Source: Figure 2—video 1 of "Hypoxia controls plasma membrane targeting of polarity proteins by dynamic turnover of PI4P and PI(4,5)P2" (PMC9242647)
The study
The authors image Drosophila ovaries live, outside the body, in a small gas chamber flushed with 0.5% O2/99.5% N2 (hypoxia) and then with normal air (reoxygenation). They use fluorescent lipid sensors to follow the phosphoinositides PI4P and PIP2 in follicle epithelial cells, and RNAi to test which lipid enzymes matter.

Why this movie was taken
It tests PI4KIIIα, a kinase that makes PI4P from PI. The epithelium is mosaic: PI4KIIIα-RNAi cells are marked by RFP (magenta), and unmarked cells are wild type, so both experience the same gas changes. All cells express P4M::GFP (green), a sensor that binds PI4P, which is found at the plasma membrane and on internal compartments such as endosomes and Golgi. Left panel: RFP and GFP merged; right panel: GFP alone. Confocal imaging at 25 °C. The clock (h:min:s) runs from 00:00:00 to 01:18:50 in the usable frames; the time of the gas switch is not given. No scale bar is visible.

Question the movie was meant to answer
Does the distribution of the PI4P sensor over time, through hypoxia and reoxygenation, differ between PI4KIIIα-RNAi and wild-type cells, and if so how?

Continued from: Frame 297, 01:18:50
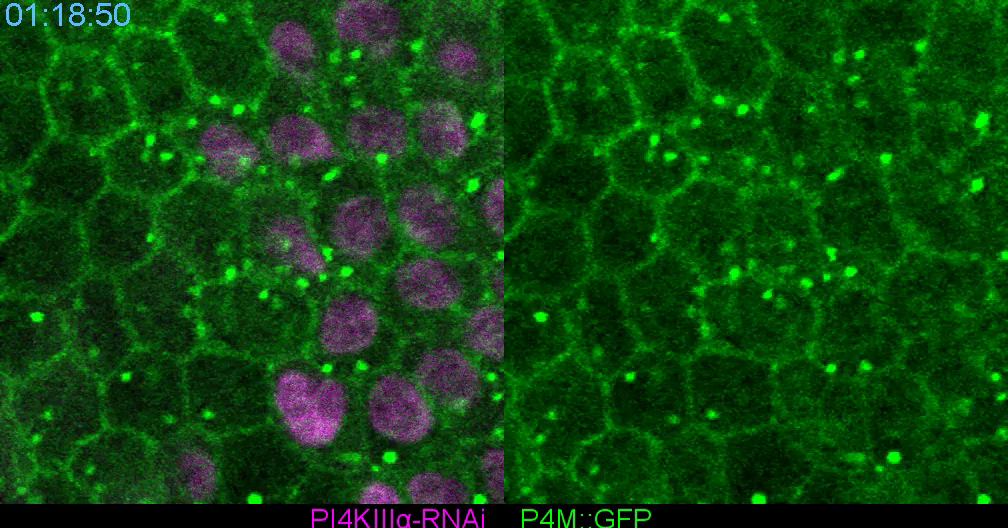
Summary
Follicle cells maintain PI4P by ATP-dependent phosphorylation of PI, with separate kinases probably supplying plasma membrane and internal compartments. At 00:00:00, wild-type cells concentrate P4M::GFP at their borders, while PI4KIIIα-RNAi cells have weak borders but bright internal puncta.

From about 00:09 to 00:27, puncta fade in both genotypes and RNAi cells temporarily gain cortical sensor to nearly wild-type contrast, probably as internal PI4P falls and sensor is freed. Cortical PI4P then declines, from about 00:30 in the clone and 00:33 to 00:36 in wild type. It falls to half at about 00:39 and 00:45, and is mostly gone from the clone by 00:48 and from wild-type cells by about 01:00. Failing ATP is the likely cause.

The clock changes appearance at 01:06, probably marking reoxygenation. Wild-type cells begin rebuilding cortical PI4P by 01:07:30, cell by cell, with puncta following, and most have outlines by 01:13:10. RNAi cells reverse the order: puncta return from about 01:10:10, nuclear RFP from about 01:10:50, and weak borders only from about 01:12:20. These hold at roughly half of wild-type contrast through 01:18:50. Energy and internal PI4P therefore return without full membrane recovery.

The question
Yes, the distributions differ. RNAi cells begin with about half the cortical contrast of wild type (00:00:00 to 00:09:00), transiently resemble wild type (about 00:15 to 00:27), then lose their outlines about six minutes earlier. Both genotypes become diffuse by 01:07:10. Afterwards wild-type cells restore cortex and then puncta, whereas RNAi cells restore puncta first and only a weak cortex, in about their starting proportion to wild type (01:13:10, 01:18:50).

The movie answers clearly for delayed, weaker cortical recovery, because clone and neighbours share the gas change and the clone's puncta and nuclear import return before its borders. It also supports earlier loss, since both genotypes had similar cortical sensor beforehand and the tissue stayed nearly still, although the sensor may not report total lipid. Switch times are inferred, the evidence is one large clone plus part of a separate RNAi cell, and recovery beyond about thirteen minutes after the presumed switch is unseen.

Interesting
1. RNAi cells gain continuous cortical P4M::GFP as their puncta fade (00:09 to 00:27). Freed sensor may reveal residual membrane PI4P, or PIP2 may be dephosphorylated to PI4P. In an all-wild-type movie from the same study, cortical P4M likewise rises as puncta vanish, while the PIP2 sensor falls only later. This favours freed sensor at the start; PIP2 breakdown could still help sustain the plateau. The gain is fairly certain, its cause less so. Imaging both sensors together in RNAi clones, and knocking down PIP2 phosphatases, would separate these.

2. RFP spreads from nuclei into cytoplasm from about 00:06 to 00:18, overlapping the loss of puncta, then returns from about 01:10:50. Nuclear import probably fails and restarts with ATP; the same leak and refill occur in the study's PIP2-sensor movie of this knockdown. In the study's cultured human cells, an ATP sensor dims under hypoxia and recovers with air. I am confident of the redistribution, moderately of the cause. An ATP sensor in follicle cells, a second import reporter and Ran imaging could test it.

3. Wild-type cells recover at different times, starting at one end of the clone border, and nuclear RFP returns in a wave from that same end, between about 01:10:50 and 01:12:30. Oxygen or ATP may return unevenly, or cells may differ in metabolism. Staggering is clear and also seen in the all-wild-type movie, so the clone does not cause it. Single-cell oxygen and ATP sensors, with repeated cycles, would show whether the order is fixed.

